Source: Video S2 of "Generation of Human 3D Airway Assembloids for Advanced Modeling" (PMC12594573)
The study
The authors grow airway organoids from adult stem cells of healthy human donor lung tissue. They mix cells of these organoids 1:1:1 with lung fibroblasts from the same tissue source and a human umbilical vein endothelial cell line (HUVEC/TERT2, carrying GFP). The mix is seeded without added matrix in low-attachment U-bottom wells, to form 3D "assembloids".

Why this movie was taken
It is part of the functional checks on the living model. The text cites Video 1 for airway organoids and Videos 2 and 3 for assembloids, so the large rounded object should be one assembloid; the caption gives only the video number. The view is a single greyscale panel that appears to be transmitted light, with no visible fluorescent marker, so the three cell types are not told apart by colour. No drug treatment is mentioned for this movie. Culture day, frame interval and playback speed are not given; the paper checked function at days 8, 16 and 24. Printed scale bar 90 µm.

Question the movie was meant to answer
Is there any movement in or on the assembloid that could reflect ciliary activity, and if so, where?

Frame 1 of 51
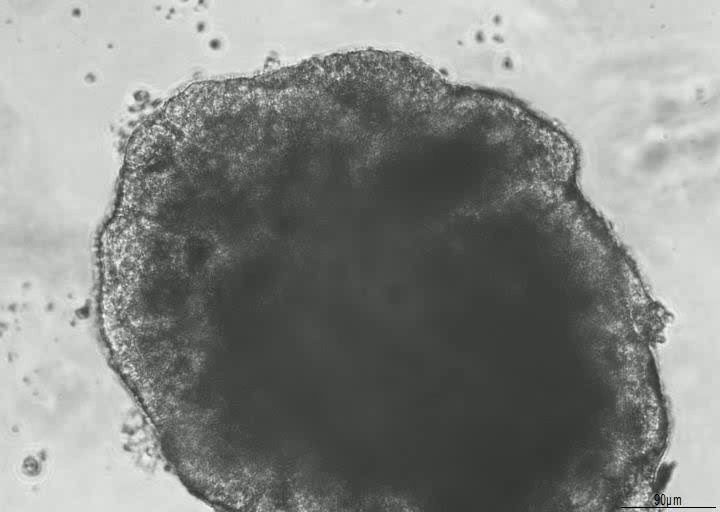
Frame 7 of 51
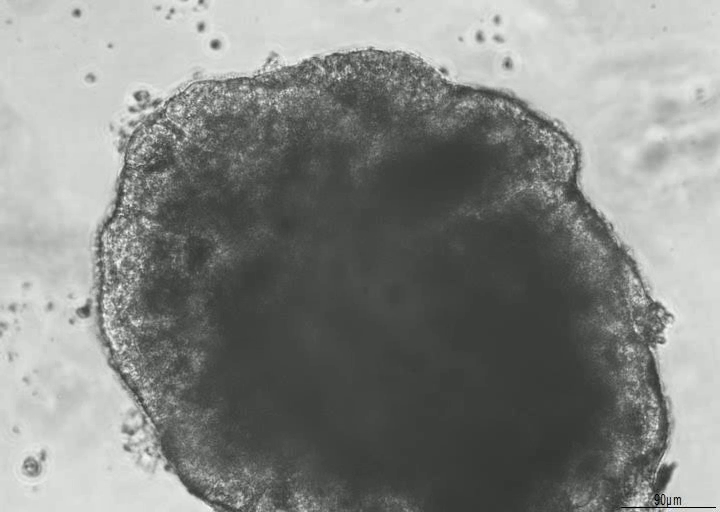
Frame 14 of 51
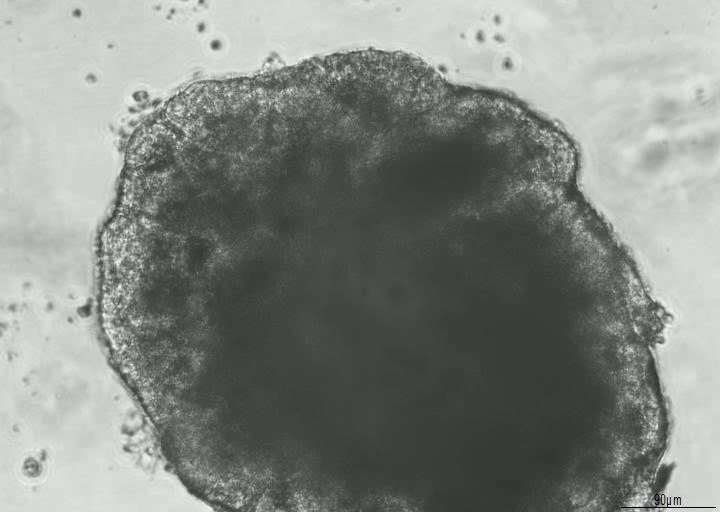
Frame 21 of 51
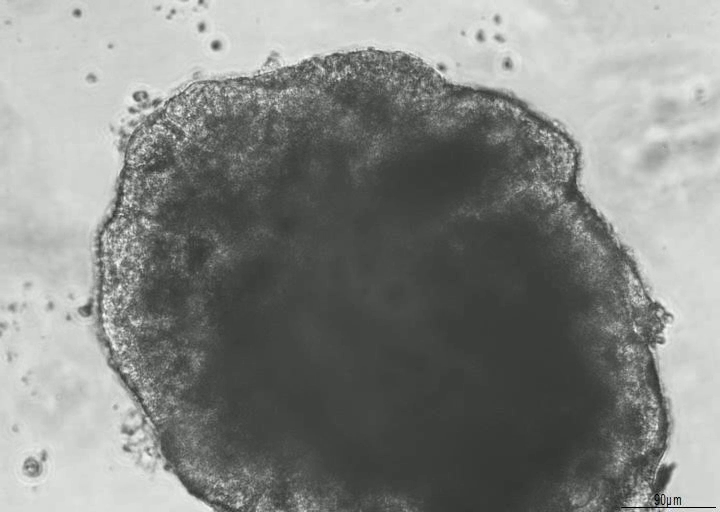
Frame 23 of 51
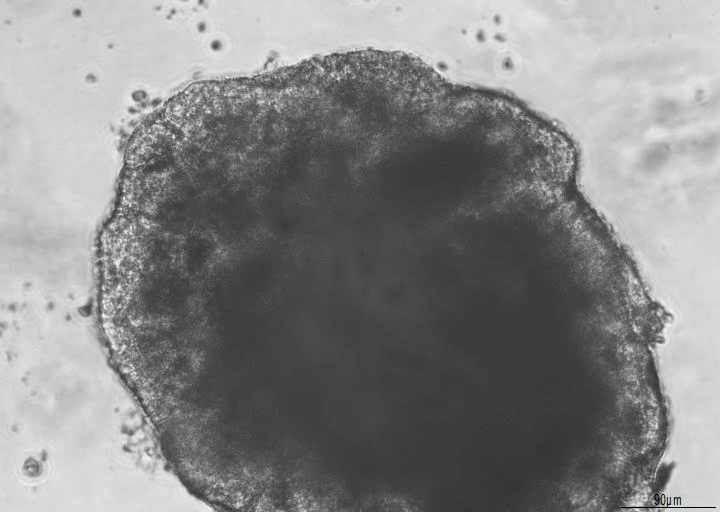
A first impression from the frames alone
A short stretch of fringe flickers while the border behind it stays still. Seen: a fringe roughly 8 µm deep changes its light and dark pattern between frames along about 30 µm, while the border and shoulder fold hold position. Established: human airway cilia are about 6–7 µm long and beat faster than ordinary frame sampling resolves. Inference: one or a few neighbouring multiciliated cells face the medium here. The confinement to a short stretch suggests that differentiation or apical-out polarity is patchy. A defocused edge would also give a fringe, but should not flicker alone.

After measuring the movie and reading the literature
One small patch of the tissue edge flickers
On one lab-grown human airway tissue ball, one strip of outer edge about 20 micrometres long shimmers from frame to frame while the edge beneath it barely moves, which fits one or two cells with beating hairs facing the liquid, though no stain or fast recording proves it.

Three tests that would prove beating cilia cannot be run here: fast recording, a cilia stain at the site, and a fixed or cilia-negative control. A fourth, a clean repeat in the other assembloid movie, was run and failed (0 of 1). The claim is therefore kept small: 1 patch on 1 assembloid.

That patch is real. It is a strip about 19 µm long on the left flank, reaching 5-6 µm beyond the dark border line, smaller than first described. The line beneath it moves about 0.07 µm between frames, no more than its neighbours, although the whole body turns slowly.

Any contrasted edge flickers when an image jitters. After local shift and focus terms were removed and edge contrast divided out, 2 of 34 separate border windows stood above 0.56: this patch and a loose clump that tumbles at the top of the body. The patch scores 0.97 when the window is centred on it and 0.78 when it is not. The adjoining stretch with similar halo is quiet. Its frame differences ignore the whole-frame compression rhythm, and its fluctuations span several pixels, unlike pixel noise. It has almost no memory from frame to frame (0.06), as undersampled fast motion would.

Some results pull the other way. Three other border arcs share part of the high-frequency character. The two foci sit about 18 px apart, uncomfortably near a 16-px codec block. They do not vary together, and no beat frequency emerges. In Video S3 the 2 of 16 windows that reach the same level both hold attached bodies. Video S1 cannot be tested.

One or two multiciliated cells facing the medium remains the best explanation, about 75%. Fluttering debris is the main rival, about 15%; a particle drifts towards the spot, but the flicker does not grow as it arrives. What is seen is local flicker; cilia as its cause is inferred.

Patchy differentiation or polarity is not shown by one optical plane. The paper gives better evidence: two separate ciliated tufts in its electron micrograph of an assembloid (Fig 6C) and scattered ciliated cells in the parent organoids (Fig 2C). Its text assigns ciliary movement to assembloids and outward ciliated cells to this movie. Uneven outward cilia on airway spheroids were measured in Anthrobots. What is left as new is a location and a size, which is of low interest.

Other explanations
1. Loose debris or mucus fluttering in the halo: about 15%. For: a dark particle beside the lower focus moves about 10 px towards the border, and in S3 the strongest sites are attached bodies. Against: flicker amplitude falls slightly with time (r -0.24 lower focus, -0.22 upper) rather than rising as the particle arrives; the arc between particle and focus is quieter (2.5-2.9). Fluttering would itself need a driver, which could be cilia or medium flow.
2. Compression: about 5%. For: blocky difference map and focus spacing near 16 px. Against: decoupled from whole-frame differences, no 12-frame rhythm, and no 8-px row pattern (7.3-8.5).
3. Jitter or focus change at a contrasted edge: about 3%. Against: regressed out; neighbouring edge quiet; dark line steady.
4. Blebbing or crawling: about 2%. Against: these are slow; frame correlation is 0.06.

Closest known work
Nearest: PMC12594573 (source; opened). Same assembloids, claims ciliary movement for this movie, shows sparse outer tufts. Left as new: only the position, size and time behaviour of one flickering patch.
PMC10811512 (Anthrobots; opened). Adult human lung epithelial spheroids turn cilia outward in low-adhesive culture; clustering and 'free-floating' ciliary patches scored in about 350 bodies. Same: uneven outward cilia without matrix. Differs: epithelial only, stained.
PMC10220522 (opened). Beating cilia on the exterior of apical-out airway organoids, in a video; about 50% ciliated. Differs: epithelial only.
PMC11714201 (opened). Apical-out organoids with myofibroblast-like cells; beating measured by an algorithm. Differs: mostly ciliated cells.
PMC12467051 (AggreBots; abstract opening only, not opened). Aggregated airway spheroids moved by exterior cilia.

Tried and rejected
Regional registration: shifts are sub-pixel, consistent with slow rotation, and do not explain the patch. Regression of local shift and defocus: patch survives. Beat frequency: no clear peak in 51 frames of unknown rate. Coupling of the two foci: -0.06, no common stroke. Codec tests: rhythm and coupling negative; 16-px spacing unresolved. Clean-fringe repeat in S3: negative. Half-maximum border tracking at the patch gave an apparent 2.33 px per frame, because the flickering halo crosses the threshold; replaced by the dark-line minimum. Track of particle G jumped between objects and was discarded. Slow particle drift was not used as evidence of ciliary flow, since stage or medium drift cannot be separated.

